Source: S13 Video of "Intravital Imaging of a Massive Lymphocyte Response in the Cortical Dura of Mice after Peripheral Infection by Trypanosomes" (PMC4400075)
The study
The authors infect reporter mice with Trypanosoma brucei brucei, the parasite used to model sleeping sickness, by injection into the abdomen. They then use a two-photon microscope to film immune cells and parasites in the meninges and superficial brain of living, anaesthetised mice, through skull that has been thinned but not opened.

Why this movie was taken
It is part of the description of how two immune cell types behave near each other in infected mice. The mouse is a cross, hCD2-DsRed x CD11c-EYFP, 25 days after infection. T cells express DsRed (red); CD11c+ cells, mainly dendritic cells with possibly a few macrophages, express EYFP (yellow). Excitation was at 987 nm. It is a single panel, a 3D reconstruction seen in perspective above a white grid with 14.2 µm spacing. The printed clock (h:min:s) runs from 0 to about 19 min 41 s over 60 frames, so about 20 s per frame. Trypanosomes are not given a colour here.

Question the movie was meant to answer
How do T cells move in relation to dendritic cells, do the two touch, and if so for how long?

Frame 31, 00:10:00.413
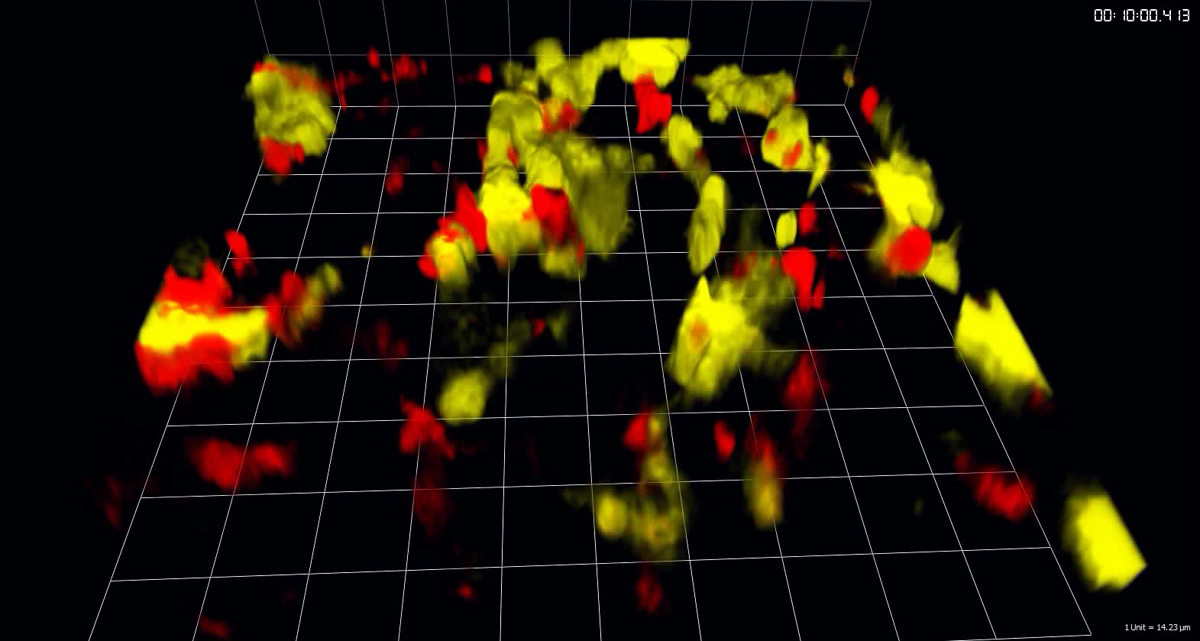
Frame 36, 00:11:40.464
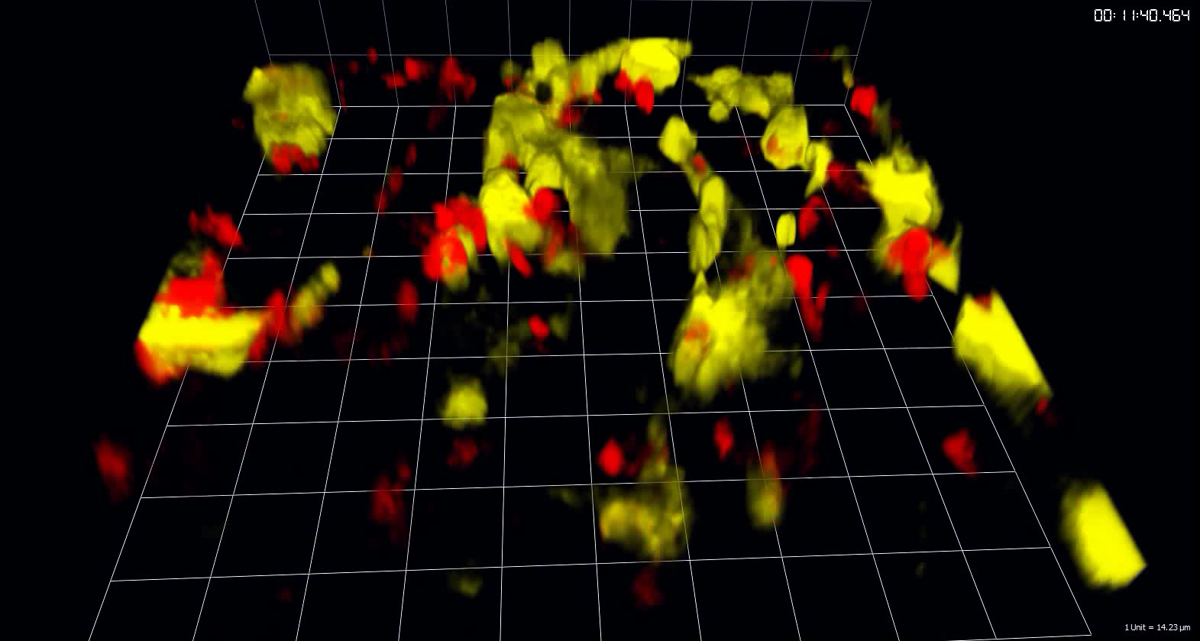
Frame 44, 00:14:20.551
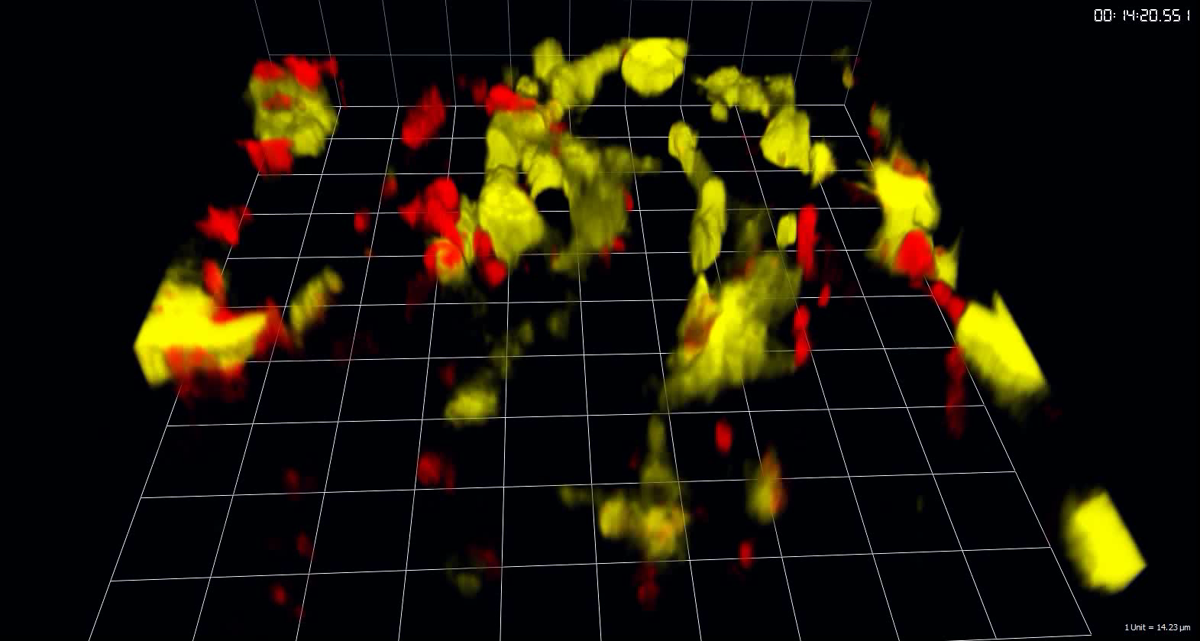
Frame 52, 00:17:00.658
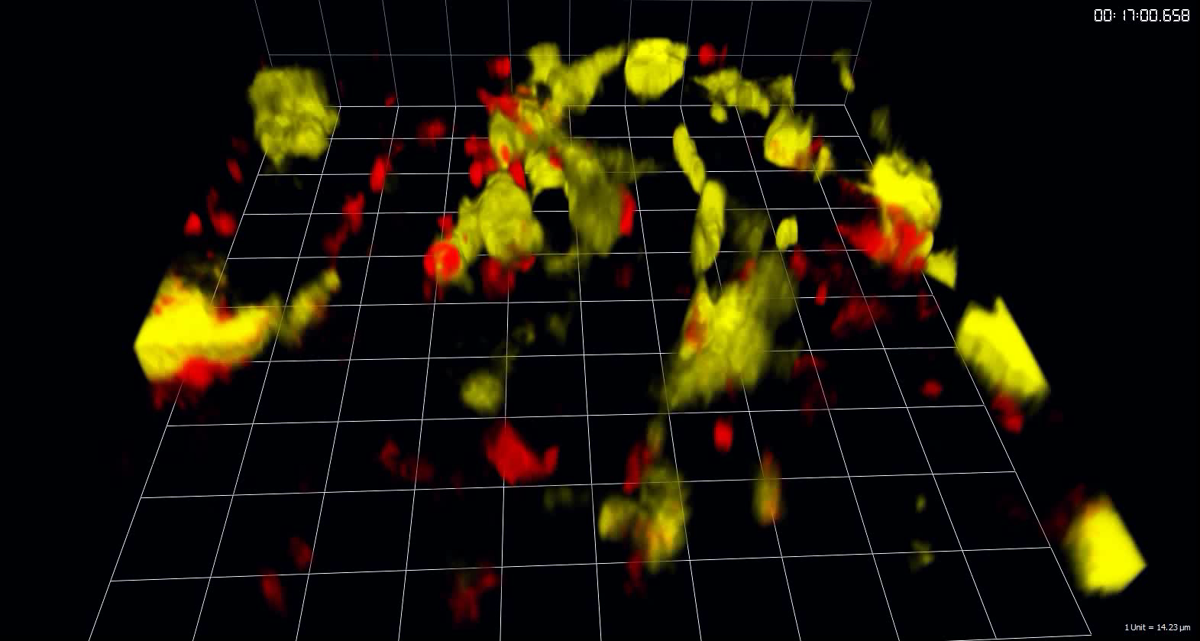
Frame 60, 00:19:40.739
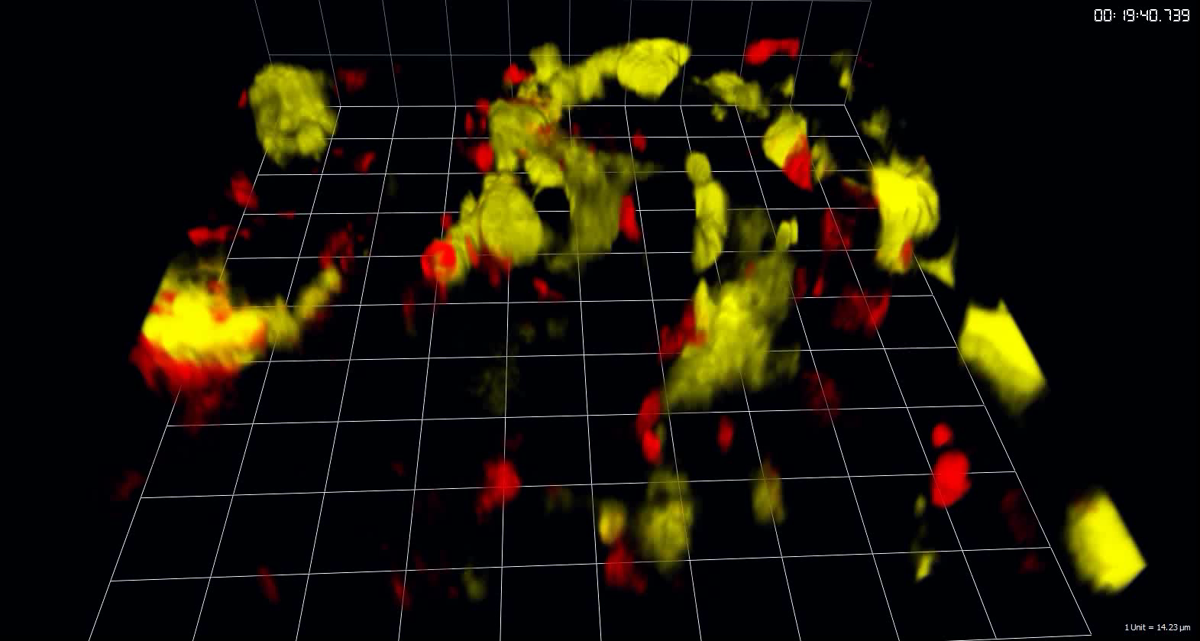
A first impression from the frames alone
T cell signal becomes a persistent ring around a CD11c+ core. Seen: this body carries T cell signal on its top from the start, with a tiny ring-like mark near 3:20. From about 10:40 DsRed spreads over it, and by 15:00 it forms a rounded DsRed ring with a mixed DsRed/EYFP centre. At 15:40 EYFP is briefly prominent again; the ring is back at 16:00 and lasts to the end. Inference: a T cell may be cupping a CD11c+ protrusion, the CD11c+ cell may be enclosing a T cell, or one cell may be taking material from the other. The geometry is unlike the other long contacts, which are patches or wedges.

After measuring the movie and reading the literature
T cell nestles against an antigen-presenting cell
In one spot in the brain coverings of one mouse with sleeping-sickness parasites, what looks like a T-cell ring around another immune cell is more likely a T cell, or two overlapping ones, lying on or in a hollow of that cell, at the same contact the authors marked with an arrow.

Said first: whether one cell encloses the other cannot be tested here. It needs orthogonal sections of the raw stack, and we have one oblique rendering of one body in one mouse.

The finding concerns a small CD11c+ body in infected dura where T cell signal was said to become a lasting ring around a CD11c+ core. The change is there. In 32 of 32 early frames the centre has no red-dominant pixels; it turns red from frame 33 and stays largely red to the end, apart from frame 48.

The geometry needs correcting. Late on, the inside of the 'ring' contains a round red spot with almost no EYFP, with EYFP as an arc on the left and a cup on the right and below. At a strict threshold EYFP lines 0.89-1.00 of the spot in 9 of 10 frames 44-53, about 3 min, but not in frames 54-60, and at a looser threshold the lining is mostly 0.39-0.69. The closed look is therefore shorter and more fragile than first described.

Ordinary overlap explains most of it. A T cell reaches the flank in frames 29-32, just before the body turns red. Green falls to 0.29 of its value; in 127 yellow-to-red patches elsewhere it falls to a median of 0.17. At frame 48 EYFP returns within 20 seconds, locally (51, 119, 57; static EYFP rank 17 of 58), so it was hidden or displaced, not consumed. EYFP-lined red bodies are common: 8 other tracks at the strict threshold.

Some results went against my reading. The curved arc inside red was not seen at the 6 other sites viewed. The paper's Fig 9A,C suggested that single T cells look like rings, but only 19 of 930 isolated cell-frames in this movie have a dim centre, so I dropped that idea; overlapping T cells or an EYFP process must shape the ring.

I favour a T cell, or two, on or in a hollow of the CD11c+ cell (about 0.68). Partial enclosure is the most novel reading left (about 0.15). Channel subtraction and poor Z resolution may also shape the outline.

The source paper marks exactly this site in Fig 8D,E as one T cell in contact for 20 minutes. Continuous contact by the same T cell is not proven by the movie, since other T cells arrive. The nearest enclosure study opened, in hepatocytes, has the serial sections missing here. What remains new is only the shape, in 1 of 1 bodies; no other movie carries both labels.

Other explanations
1) The CD11c+ cell partly encloses a T cell, about 0.15. Needs sections showing EYFP on the near and far sides; cannot be run. For: red spot 0.89-1.00 lined by EYFP in 9 of 10 frames 44-53 at the strict threshold, arc. Against: the lining falls to 0.39-0.69 at the looser threshold, no closed spot after frame 53, red lies outside the arc, and 8 other strict-threshold tracks of lined red bodies look like plain overlap at the sites viewed. 
2) A T cell wraps a CD11c+ protrusion (first reader's title), about 0.07. For: a yellow hook near the centre in frames 33-44. Against: the late red spot is nearly EYFP-free. 
3) Channel processing or rendering makes the ring, about 0.09. For: signal leaking from DCs into the T cell channel was subtracted in some cases, channels sometimes smoothed, contrast usually enhanced, Z resolution several microns. Needs the raw stack. Against: onset follows an arriving T cell after 32 yellow frames under the same display. 
4) Transfer or uptake of material, about 0.01: EYFP returns in one frame and red is saturated. 
Whole-volume drift or a spliced frame at 48 is rejected (rank 17 of 58).

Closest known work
Nearest: PMC4400075 (source; passages and Fig 8 opened): same contact, same panels, reported as prolonged T cell-DC contact. Left as new: only the shape (EYFP arc beside an EYFP-poor T cell spot) and the doubt about whether it is one T cell throughout. 
PMC7057271 (passages read): hepatocytes enclose live CD4+ T cells, with sequential z stacks showing closure; different host cell, and that proof is missing here. 
PMC5595162 (passages read): methods follow-up showing T cells and CD11c+ cells in infected meninges; no ring in the passages returned. 
PMC10723712 (passages read): chronic T. brucei meninges; antigen presentation to T cells predicted computationally; no live contact geometry in the passages returned. 
PMC4780025 (opened; wrap, engulf, surround and cup returned nothing): review of the dendritic cell synapse. 
Listing only: PMC6743022, PMC3606384 (T cells with DCs in lymph node and lung), PMC3499560 (DCs that phagocytose apoptotic T cells), PMC8231098, PMC8151334 (trogocytosis reviews). Nine searches returned no such geometry in dura, which is weak evidence of absence.

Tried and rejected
Drift or splice at frame 48: rejected. Bleaching: static EYFP stays 145-160 while the target falls three-fold. A native ring look of single T cells: tested, 19 of 930 isolated cell-frames, so dropped as an explanation; the test is limited because all pixels with nearby EYFP are excluded and smoothing may hide dim centres. Uniqueness of an EYFP-lined red body: rejected, 8 other strict-threshold tracks. My first report's statement that five sampled regions showed no comparable structure was too strong: those windows partly missed the contacts. It now rests on the 6 sites in a check. DsRed volume: unusable, saturated. Void area by connected components failed in 11 of 12 frames, and angular coverage in a check is not used because neighbouring EYFP enters the window. Registration in checks gave only warnings. A check crop missed the body. Repeat in another two-label movie: none available.

